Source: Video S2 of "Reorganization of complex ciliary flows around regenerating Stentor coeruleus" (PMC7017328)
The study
Stentor coeruleus is a large single-celled ciliate with short body cilia and a band of longer oral cilia, grouped into plates called membranelles (the membranellar band). The authors make cells shed this band with a brief 10% sucrose shock, then film the beating cilia and the surrounding flow as a new band regenerates.

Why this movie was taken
It is a high-speed recording of a live cell about 6.5 h after sucrose shock, while regeneration is under way. Cells were generally held still on poly-D-lysine-coated glass. The image is greyscale transmitted light with no fluorescent marker; the exact optical mode is not stated for this file. There is one panel. The printed clock runs from 0 to 496 ms over 150 frames, about 3.3 ms apart; the paper gives recording rates of 1 kHz. No scale bar is visible, and the frames do not label which end is anterior.

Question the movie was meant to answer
How do the cilia of the regenerating band move at this stage, and how does the movement of neighbouring and distant cilia compare over time?

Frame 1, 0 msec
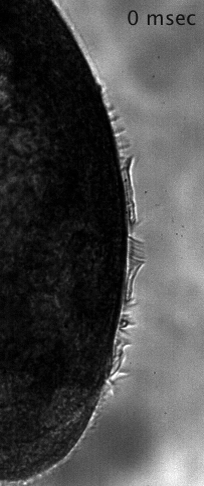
A single Stentor cell is rebuilding its feeding organ on its flank. In an intact cell, the membranellar band rings the anterior end, and each membranelle is a plate of tightly packed long cilia that beats as a unit. Dynein motors slide the microtubules to bend each cilium, and neighbouring plates normally beat with a small phase lag, so metachronal waves travel along the band and drive feeding currents. Sucrose shock sheds this band; in Stentor generally, new basal bodies then assemble in a lateral oral primordium, grow cilia, align into membranelles and later move to the anterior.

At about 6.5 h, this cell already bears long cilia over a limited stretch of its side, while the cortex beyond either end shows only a short or barely resolved fringe. The cilia differ in posture along the stretch: some lie folded along the surface in long bundles, a mid-band group stands out as parallel shafts, and toward one end they form splayed, divergent tufts. The bundled groups suggest that neighbours share a beat phase, whereas the tufts probably reflect poorer alignment, though cilia pointing toward or away from us could look similar. One frame cannot establish beating; the next milliseconds will test whether this local order becomes a travelling wave.

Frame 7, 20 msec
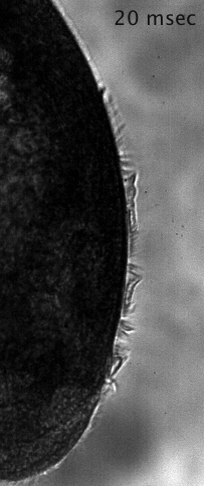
The long cilia are beating, and over much of the band they pass a metachronal wave toward the tufted end. The cell's edge stays put while the two folded bundles keep their shape and spacing and advance steadily, by about one-seventh of the distance between them. Because cilia are anchored at their basal bodies, this is the bend phase moving to successive cilia, not cilia travelling. The parallel shafts that stood out mid-band lose their distinct outline as their phase changes, so their posture was a moment in the beat rather than a fixed local structure. If the bundles are successive crests, the local period is roughly 130 ms.

Neighbours probably coordinate through the fluid and their cortical connections. The tufted end also moves, but less uniformly: a ring-like tuft opens into a wedge and the terminal tufts gather into a bundle. That regrouping weakens my earlier reading of fixed misalignment, though imperfect coordination there remains possible.

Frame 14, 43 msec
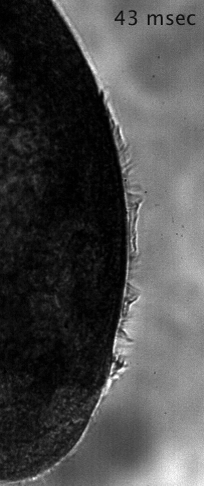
The metachronal wave keeps moving toward the tufted end, but not at one speed. The leading edge of the folded bundle farther from the tufts advances by about a quarter of the distance between the two bundles, while that of the nearer one moves only about 15%. The spacing therefore shrinks by roughly a tenth, so my 130 ms period, which assumed steady spacing, is only a rough estimate. The nearer bundle also shortens: its cilia now converge on a peaked tip, with straighter shafts fanning out behind as they enter another part of the beat.

At the tufted end, the wedge holds together at first, then frays into separate tips over the last 10 ms or so, while the terminal loop flattens against the cortex. Plates there are probably not yet locked to their neighbours, or the band curves out of the focal plane. Upstream, cilia newly folded along the surface may be the next crest forming.

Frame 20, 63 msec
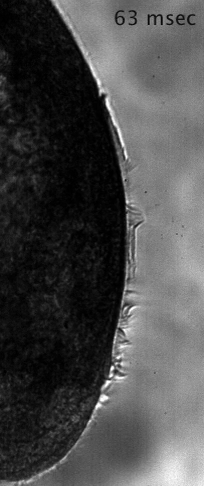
The band is carrying a train of metachronal waves, and neighbouring stretches pass through the same beat shapes in turn. Upstream, cilia that were slanted and separate at 43 ms now lie together in one long fold against the cortex, confirming that a new crest was forming there. The middle bundle gains a peaked tip with shafts fanning behind it, much as the nearer bundle looked 20 ms ago, while that nearer bundle opens into separate, hooked cilia.

The wave still slows toward the tufted end: the middle peak advances about 1.5 times as far as the nearer one, and the wedge beyond hardly moves. Shorter crest spacing there could let plates slow the wave without beating less often, perhaps because each lags its neighbour more. The terminal tuft gathers into a loop, then separates into several bundles, and flattened cilia beyond it lift briefly. These plates are active, but their coordination remains unclear where the band may curve out of focus.

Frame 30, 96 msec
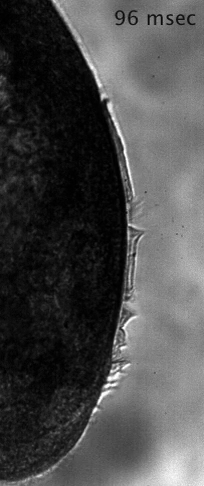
The metachronal wave spreads along the band while bunching up toward the tufted end. The upstream fold grows by more than half: its front recruits more plates, while its rear stays against a small dark notch. The notch itself slips toward the tufts by about a tenth of the fold's starting length, so it is probably a gap between bent cilia rather than a fixed feature of the cortex. Just ahead of the fold, cilia still fan outward, probably in another part of their stroke. The middle peak again advances about 1.6 times as far as the nearer one, so local slowing persists.

The nearer plates, loose and hooked at 63 ms, close into a peak within about 10 ms; their cilia then sweep down toward the dome-shaped wedge, which keeps its place. The wave is therefore compressed there rather than lost.

The terminal plates change most. Tangled bundles converge by about 86 ms, then spread into a row of roughly parallel, slanted shafts, joined by cilia that had lifted beyond them. This further weakens fixed misalignment as the cause of the tufts; overlapping beat phases could explain them, though a steady phase relation with the upstream plates is unproven.

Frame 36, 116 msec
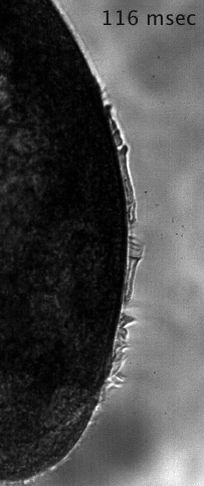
The band starts a new phase of its wave at the upstream end while the crests ahead keep compressing. The long upstream fold no longer runs unbroken from the notch: from about 106 ms a kink rises within it and sharpens into a peak, leaving looped cilia behind. Those rear plates are probably leaving the folded phase. The fold's front keeps recruiting, drawing in the cilia that had fanned ahead of it.

The middle peak opens into a block of upright, parallel shafts, the posture seen mid-band at the start, so it does recur in the beat. The trailing edge of the folded bundle ahead gains on its nearly stationary front, shortening that bundle by about a third. The nearer peak advances only about one-fifth as far as the middle one, and the dome beyond holds its place.

The terminal row was transient: by about 110 ms its shafts cross and gather into a slanted bundle and an outward fork, while cilia farther along flatten. Plates there are still changing posture, not stalled, though overlap in depth obscures their phase order.

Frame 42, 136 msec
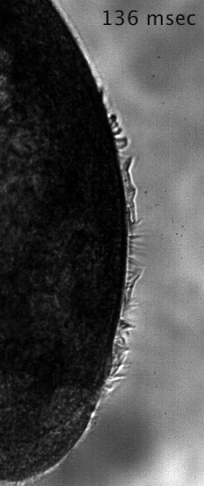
The band's middle has just completed one beat cycle. The upright block loosens at its tips and spreads into separate shafts, and by about 130 ms the block, the folds on either side of it and the nearer wedge stand almost as they did at the start. The period there is therefore about 127 ms (7.9 Hz), close to my first estimate. The middle peak still advances about three times as far as the nearer wedge, so crests keep bunching.

The upstream plates are leaving the folded phase in sequence, repeating what the middle plates did earlier. Their peak advances by about one-tenth of the distance to the middle peak, and from about 130 ms thin shafts show in a gap behind it, while the fold's front has stopped recruiting. The looped cilia farther back lift into separate hooks, probably as neighbouring groups curl out of the fold one after another. They are later than a strict repeat would be, because these rear plates were already upright at 0 ms. A fresh notch has formed behind the hooks, so the notch moves with the beat and does not hold the wave's rear.

The terminal fork closes into slanted bundles; its phase relation to upstream plates remains unclear.

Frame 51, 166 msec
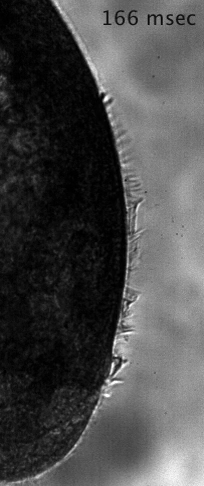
The upstream plates finish leaving the folded phase and stand up again. The hooks straighten group by group, and by 160 ms they join a long row of nearly parallel upright shafts. The posture seen mid-band at 0 ms therefore follows folding and hooking here too, as neighbours pass through it with a small lag. The rear plates nearest the notch now look as they did at about 10 ms, so they have taken some 155 ms where the mid-band took about 127 ms. The upstream peak does not simply slide: by about 153 ms its cilia have separated into shafts, and a kink farther along the same fold becomes the new peak, so one peak's speed does not give the beat period.

The middle peak advances steadily, while the wedge beyond stays put and narrows. The terminal bundles merge by 146 ms into one broad, two-armed wedge, which then creeps onward, covering less than half the distance of the middle peak. This is the best sign yet that terminal plates carry the wave, probably in compressed form.

A small curl growing at the notch may be the next crest, or the last plates unfolding.

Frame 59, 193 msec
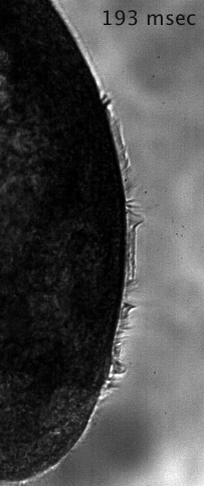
The upstream plates begin their next beat cycle, and the repeat shows that not all plates keep the same time. Their upright shafts slant by about 176-180 ms, then within roughly 10 ms collapse toward the cortex into a long fold. Near the notch the last fold began at about 43-46 ms, so those plates took about 150 ms; plates at the fold's front and in the mid-band repeat their postures after only about 127 ms. Last time the fold spread forward from the notch over roughly 40 ms; now it forms nearly together over many plates, so the phase lag between them has shrunk. It arises beyond the notch, whose curl persists as short stubs rather than seeding the crest.

Ahead, the separate kinks merge into one smooth fold with a hooked trailing peak and shafts fanning behind it. The middle peak advances about 60% as far as that peak, so slowing persists. The terminal wedge narrows to a rounded loop, mainly because its rear edge closes on its front, while a compact fold gathers just behind it, probably the next compressed crest. Beyond, a brief fork collapses toward the cortex.

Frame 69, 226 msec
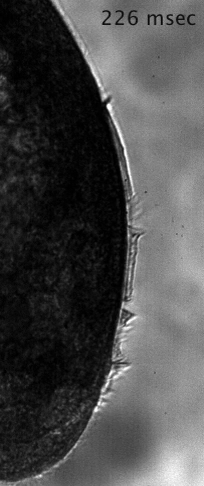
The upstream plates are growing a new crest. Their smooth fold lengthens by nearly half as its front recruits plates, while its rear stays beside the notch. The front reaches by about 210 ms the extent it had by about 90 ms, some 120 ms later, although the fold's rear formed about 150 ms after its last. The front is therefore gaining on the rear, and the two parts do not share one period.

In the middle fold, the front advances about twice as far as the hooked trailing peak; the nearer peak travels about two-thirds as far as that peak. However, the trailing peak covers only about 15% of the distance to the next peak, where a steady 130 ms wave predicts roughly 25%. Crests may jump forward by regrouping, or downstream plates may beat more slowly.

The terminal loop opens by 200 ms, regathers into a wedge by 210 ms, then draws close to shafts behind it without advancing. The compact fold behind stays put too, weakening my reading of it as the next crest. Local cilia are cycling there, but clear propagation is not visible.

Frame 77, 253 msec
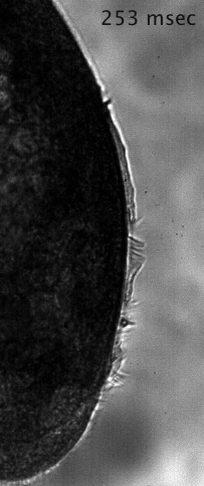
The band is repeating its beat cycle well beyond the upstream plates. The middle peak opens from about 236 ms into a block of upright, parallel shafts, as it had by 116 ms, while the fold ahead shortens by roughly 40% because its trailing edge closes on a nearly stationary front. That return after about 130 ms weakens my suggestion that mid-band plates beat more slowly, and favours crests shifting by regrouping at a shared frequency.

The nearer wedge advances only about a third as far as the middle peak and contracts into a compact loop. Beyond it, the terminal wedge opens by about 240 ms into slanted shafts, and a separate fork rises next to it and spreads into crossing cilia. A similar slanted bundle and fork appeared near 110 ms, so these plates may keep the same period, though overlap in depth limits the match.

The upstream fold still recruits plates at its front but shows only a slight kink, unlike the sharp peak present by 116 ms, so cycles are not exact copies.

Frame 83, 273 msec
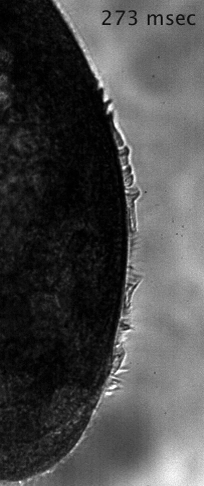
The upstream plates begin leaving the folded phase, but in a new order. Near the fold's front a kink rises from about 256 ms and sharpens into a peak, about 125 ms after those plates last unfolded. Behind it, the long fold breaks from about 260 ms into a row of closed loops. The loops deepen almost in place under a continuous outer edge, so groups of cilia are probably arching near their bases while their tips still lie together. These middle plates unfold about 150 ms after they last did, and the plates nearest the notch, which had unfolded by about 125 ms, are still folded at 273 ms. Last time unfolding began among the middle plates and reached the front later; now it begins at the front, so the rear plates are falling behind. Small curls also grow around the notch.

Mid-band plates keep steady time: their upright block loosens into fainter, separate shafts, as it did between 116 and 136 ms. Neighbouring regions thus beat at somewhat different rates.

The middle peak advances about three times as far as the nearer loop, shortening their spacing by roughly a fifth. Terminal shafts gather into a small wedge beside a still-splayed fork, whose phase order remains unclear.

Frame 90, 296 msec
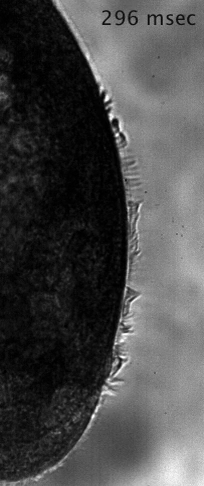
Most of the upstream plates leave the fold and stand up again. Their closed loops hold until about 280 ms, open into hooks by 286 ms, and form a row of upright, nearly parallel shafts by 293-296 ms. The whole upstream stretch had reached that posture by 160 ms in the last cycle, so the forward plates are within a few milliseconds of a mid-band repeat.

The plates beside the notch are not. Their part of the fold becomes an isolated loop, then pinches in two, and it is still curled at 296 ms, although the same plates stood upright 130 ms earlier. They therefore lag by a few tens of milliseconds, probably because they beat more slowly, and unfolding now runs back toward the notch, contrary to a simple wave leaving it. Separate small curls stand at the notch behind this remnant.

Farther along, the fold recruits loose mid-band shafts at its front. Its trailing peak and the middle peak advance about equally, but the nearer loop barely moves, so crests still crowd. Terminal bundles sharpen into a wedge beside the fork, much as they stood at about 163 ms, so these plates repeat after roughly 133 ms.

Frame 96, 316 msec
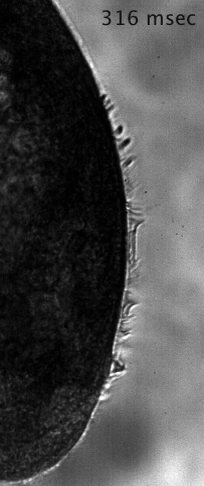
The band is repeating its beat sequence even in the crowded terminal plates. There the wedge draws into a compact loop by about 313 ms, while the fork beyond leans in and flattens toward the cortex. Similar changes were present by 186-193 ms, a repeat after about 130 ms. Mid-band, kinks merge into one smooth fold with a hooked trailing peak and shafts fanning behind it, also as at 193 ms. The middle peak again advances only about 60% as far as that trailing peak, and opens into a curved hook as it goes.

The upstream plates are out of step with this. Forward of the remnant, upright shafts slant and fade, as they did about 127 ms earlier, and a separate bundle gathers among them by about 306 ms. The remnant loops beside the notch only now part into two tufts. In the last cycle these rear plates were already folding by about 190 ms together with those ahead; here they have yet to finish unfolding. They probably beat more slowly than their neighbours, so the lag between them grows with each cycle.

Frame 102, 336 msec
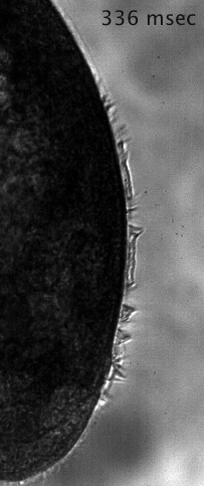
The forward upstream plates switch into the folded phase on time, without the plates behind them. Their slanted shafts gather from about 323 ms and by 330 ms lie in a fold, which again forms almost together over many plates. At the fold's front this comes about 125 ms after the last time. The fold now stops well short of the notch: in the last cycle it reached back almost to it, but here the parted remnant tufts shrink to short, slanted stubs and stay out of it. The rear plates have therefore fallen behind rather than delayed the whole stretch, and the fold's rear edge marks a break in phase between neighbours.

Downstream, the mid-band fold tightens its loose front into a clear edge. Its trailing peak still outruns the middle peak, whose curved hook closes into a wedge while advancing about two-thirds as far; the nearer cilia gather into a smaller wedge and move less still.

The terminal loop opens by about 326-330 ms into shafts fanning from a narrow base. It also opened by 200 ms, supporting a period near 130 ms there. The fan probably reflects plates separating in phase, although overlap in depth could exaggerate it.

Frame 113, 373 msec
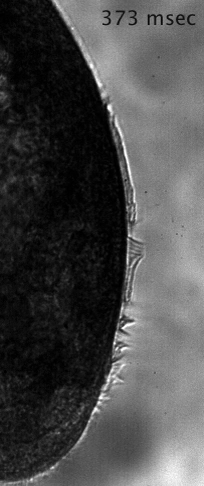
The rear upstream plates finally join the fold, and it spreads in both directions. Its length more than doubles: the front recruits forward, while the rear extends back to the notch as the slanted stubs there fold down, the last of them after about 360 ms. These rear plates last folded at about 200 ms, so their cycle took roughly 165 ms. In the first cycle they folded some 40 ms before the plates ahead; now they follow by about 30 ms, so the fold spreads backward. The wave therefore does not simply start at the notch, and the local direction of spread can reverse when neighbours beat at different rates.

Mid-band plates keep steadier time. Their hooked trailing peak opens by 366-373 ms into parallel shafts that still meet along a curved outer edge. A similar opening began near 236 ms, so about 130 ms separates the two. The middle wedge advances about half as far as that outer edge.

The terminal fan leans over by 353-360 ms, then separates into two tufts, and short cilia beyond it lift. A comparable split appeared near 240 ms, which fits the shared period loosely, although overlap still obscures the order.

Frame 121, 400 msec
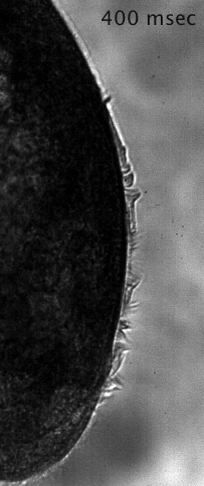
The front of the upstream fold starts to lift on its usual rhythm, while the rear plates slip further. A kink rises near the fold's front by about 383-386 ms, and by 396-400 ms it is a sharp peak with closed loops behind it. Loops and a peak were present at 273 ms, roughly 127 ms earlier. The plates midway along the fold are slower, beginning to arch some 140 ms after they last did, and cilia nearer the notch stay folded apart from a small stub there. Unfolding thus again begins at the front, and the rear plates lag.

Mid-band, the parallel shafts loosen into fainter, separate ones by 390 ms, again about 130 ms after the last time. The middle peak advances while the nearer wedge only rounds into a compact loop, shortening the gap between them by roughly 40%.

The terminal tufts sharpen into a long slanted bundle beside a fork of crossing cilia, as near 110 and 250 ms. A third appearance strengthens a shared period of roughly 130-140 ms there. The small crest that formed behind the bundle since 316 ms keeps creeping forward and now merges into the bundle's rear edge, so the wave may be entering the terminal plates.

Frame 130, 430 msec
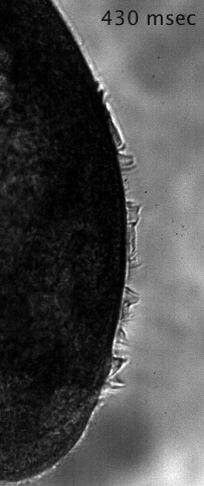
The upstream plates leave the fold in an order that runs back toward the notch. The loops open into hooks by about 410-413 ms and the plates just behind the peak stand as faint upright shafts by 420-426 ms, roughly 125-130 ms after the last time. Unfolding then reaches the next loop back, which is an open hook at 430 ms, while cilia beside the notch are still folded, although they had begun to unfold by about 283 ms in the last cycle, almost 150 ms ago. Since the peak ahead moves toward the tufted end meanwhile, plates between them now lead the cycle, with phase lagging on both sides. Small curls rise at the notch separately from the folded remnant.

The mid-band fold lengthens by nearly half as its front recruits loose shafts. Its trailing peak and the middle wedge advance about equally, as before 296 ms, while the nearer loop opens and fans almost in place.

The terminal bundle fills into a wedge whose rear edge advances nearly as far as the middle wedge, and the fork narrows to a spike. That edge can be followed back to the compact loop of 253 ms, so at least this crest appears to have passed from the nearer plates into the terminal ones, slowly.

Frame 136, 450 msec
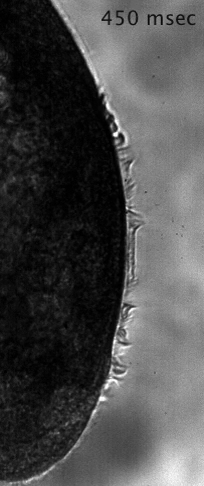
The beat cycle returns in step over much of the band, while the last upstream plates are still leaving the fold. Beside the notch, the folded remnant kinks from about 440 ms and by 446-450 ms is a row of small loops continuous with the notch curls. The same plates last began to unfold at about 283-290 ms, so their cycle again took about 160 ms, some 30 ms longer than the mid-band's. Just ahead, the open hook gathers into a slanted tuft among upright shafts that are already tilting. Plates farther forward are thus starting their next stroke while the rear ones unfold, which puts the two groups nearly half a cycle apart.

Mid-band kinks merge again into one smooth fold with a peaked trailing edge, as at 193 and 316 ms. The middle peak, now a curved hook, advances about two-thirds as far as that edge, while the nearer loop closes almost in place.

The terminal wedge rounds into a loop by 443-450 ms and the spike beyond flattens, roughly 130-135 ms after the same change. The crest that entered this wedge keeps advancing as the wedge closes, so here the local beat and the travelling wave meet.

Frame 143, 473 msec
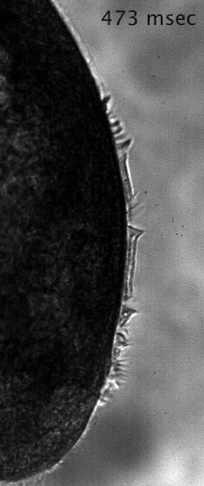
The forward upstream plates begin another stroke on time, before the plates behind them have finished the last one. Their tilted shafts collapse toward the cortex from about 453 ms and by 460 ms lie in one long fold, closing last at its front, which then recruits slightly further. The preceding fold formed by 330 ms, so this cycle took about 130 ms, as the mid-band's do.

Behind the fold, the foremost loop opens by 460 ms, and its cilia gather into a peaked tuft by 473 ms. Loops nearer the notch shrink toward short, separate shafts, so unfolding still runs back toward the notch. The slower rear plates are thus standing up while their faster neighbours fold.

Mid-band, the fold's front outpaces its trailing peak, and the middle peak moves only about half as far as that peak while closing into a wedge, again about 127 ms after the last time. The terminal loop opens by about 466 ms into slanted, roughly parallel shafts, some 130-140 ms after it last opened.

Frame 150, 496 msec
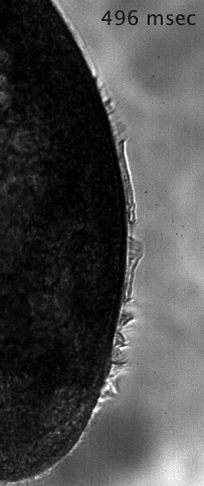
The band ends the recording still repeating its beat sequence, at more than one rate. Upstream, the new fold nearly doubles in length: by 486-490 ms its front has drawn in cilia that were fanning ahead, and the peaked tuft behind it sinks into its rear edge by 496 ms. The loops nearer the notch fade into faint, short shafts and have not folded again. Those rear plates have folded three times, at about 43, 200 and 365-380 ms, while the plates just ahead have folded four times, so they beat at about 6 Hz beside neighbours at nearly 8 Hz.

Mid-band, the middle peak opens from about 486 ms into a block of parallel shafts, about 120 ms after the last opening. Its fold shortens by about a third, while the nearer wedge advances only about a quarter as far, so crests still crowd.

The terminal shafts gather into a dark bundle by 486 ms, and a fork of crossing cilia forms beyond it, their fourth appearance, keeping a period of roughly 133 ms. Beyond these plates the short fringe, probably body cilia, has been flickering throughout at about 18 Hz, more than twice the band's rate, so the slow rhythm belongs to the new oral plates.

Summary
Stentor's rebuilt oral cilia beat in groups. Dynein bends each cilium about its fixed base, and a small lag between neighbouring plates makes a metachronal wave. At 6.5 h this wave already runs along much of the band toward the tufted, terminal end, while the cell edge stays put. Mid-band cilia stand as parallel shafts at 0 ms and open into that block again by about 116, 236, 366 and 486 ms; over this long central stretch the period is a steady 127 ms (7.9 Hz). Terminal cilia cycle through bundles, forks and loops about every 133 ms. Upstream plates go through slanting, folding, hooking and standing. Those just ahead of the notch keep mid-band time, but those beside it fold only at about 43, 200 and 365-380 ms, a period near 160 ms. They begin by leading their neighbours and end well behind. Crests advance partly in jumps, as new peaks form ahead of old ones, and crowd toward the tufted end. Fluid and cortical coupling probably coordinate the plates; neither was tested here.

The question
The movie largely answers it for this cell. Neighbouring cilia are clearly coordinated: bundles share a posture, and crests advance toward the tufts in every cycle. Distant regions are not all locked: the notch-side plates beat at about 6 Hz, the mid-band at nearly 8 Hz and the terminal plates at about 7.5 Hz. At the border between the slow and fast upstream plates, fold spread runs forward in the first cycle, is almost simultaneous in the second and runs backward in the third. One crest can be followed from the nearer plates at 250 ms into the terminal wedge by about 450 ms; others fade in between, where the beat is least regular and overlap is greatest. The short fringe beyond the tufts, probably body cilia, flickers at about 18 Hz throughout. In Stentor, a 5 h band is reported to carry several short metachronal waves, and a finished 8 h band a single one (PMC9371601); this band fits between. In the companion 8.5 h movie the oral cilia beat about every 46 ms (22 Hz), nearly three times faster, but one recording at each time and no intact band cannot show what changes the rate.

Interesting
The band behaves like stretches of oscillators with different rates joined by a slipping border. In Volvox, regions with different flagellar frequencies are likewise joined by recurrent phase defects (PMC4528573). The slow notch-side plates may be younger, shorter or more loosely coupled. Confidence is high that they run slower over this half second, low on the cause; longer recordings would show whether whole beats are dropped regularly, and basal-body staining whether the plates are less mature.

Crests crowd toward the tufted end with almost no fall in beat rate, implying larger phase lags per distance, perhaps from differently spaced plates. I am fairly confident of the crowding but unsure of its cause, since band tilt could foreshorten it. Multi-plane imaging, then tubulin staining of the same cell, would test this.

From the second cycle on, unfolding begins inside the band and spreads both ways. That lead probably follows from the slow rear plates dropping back rather than from a pacemaker. Cutting the band at the border, or raising the medium's viscosity, would show whether the rates differ on their own or through coupling.

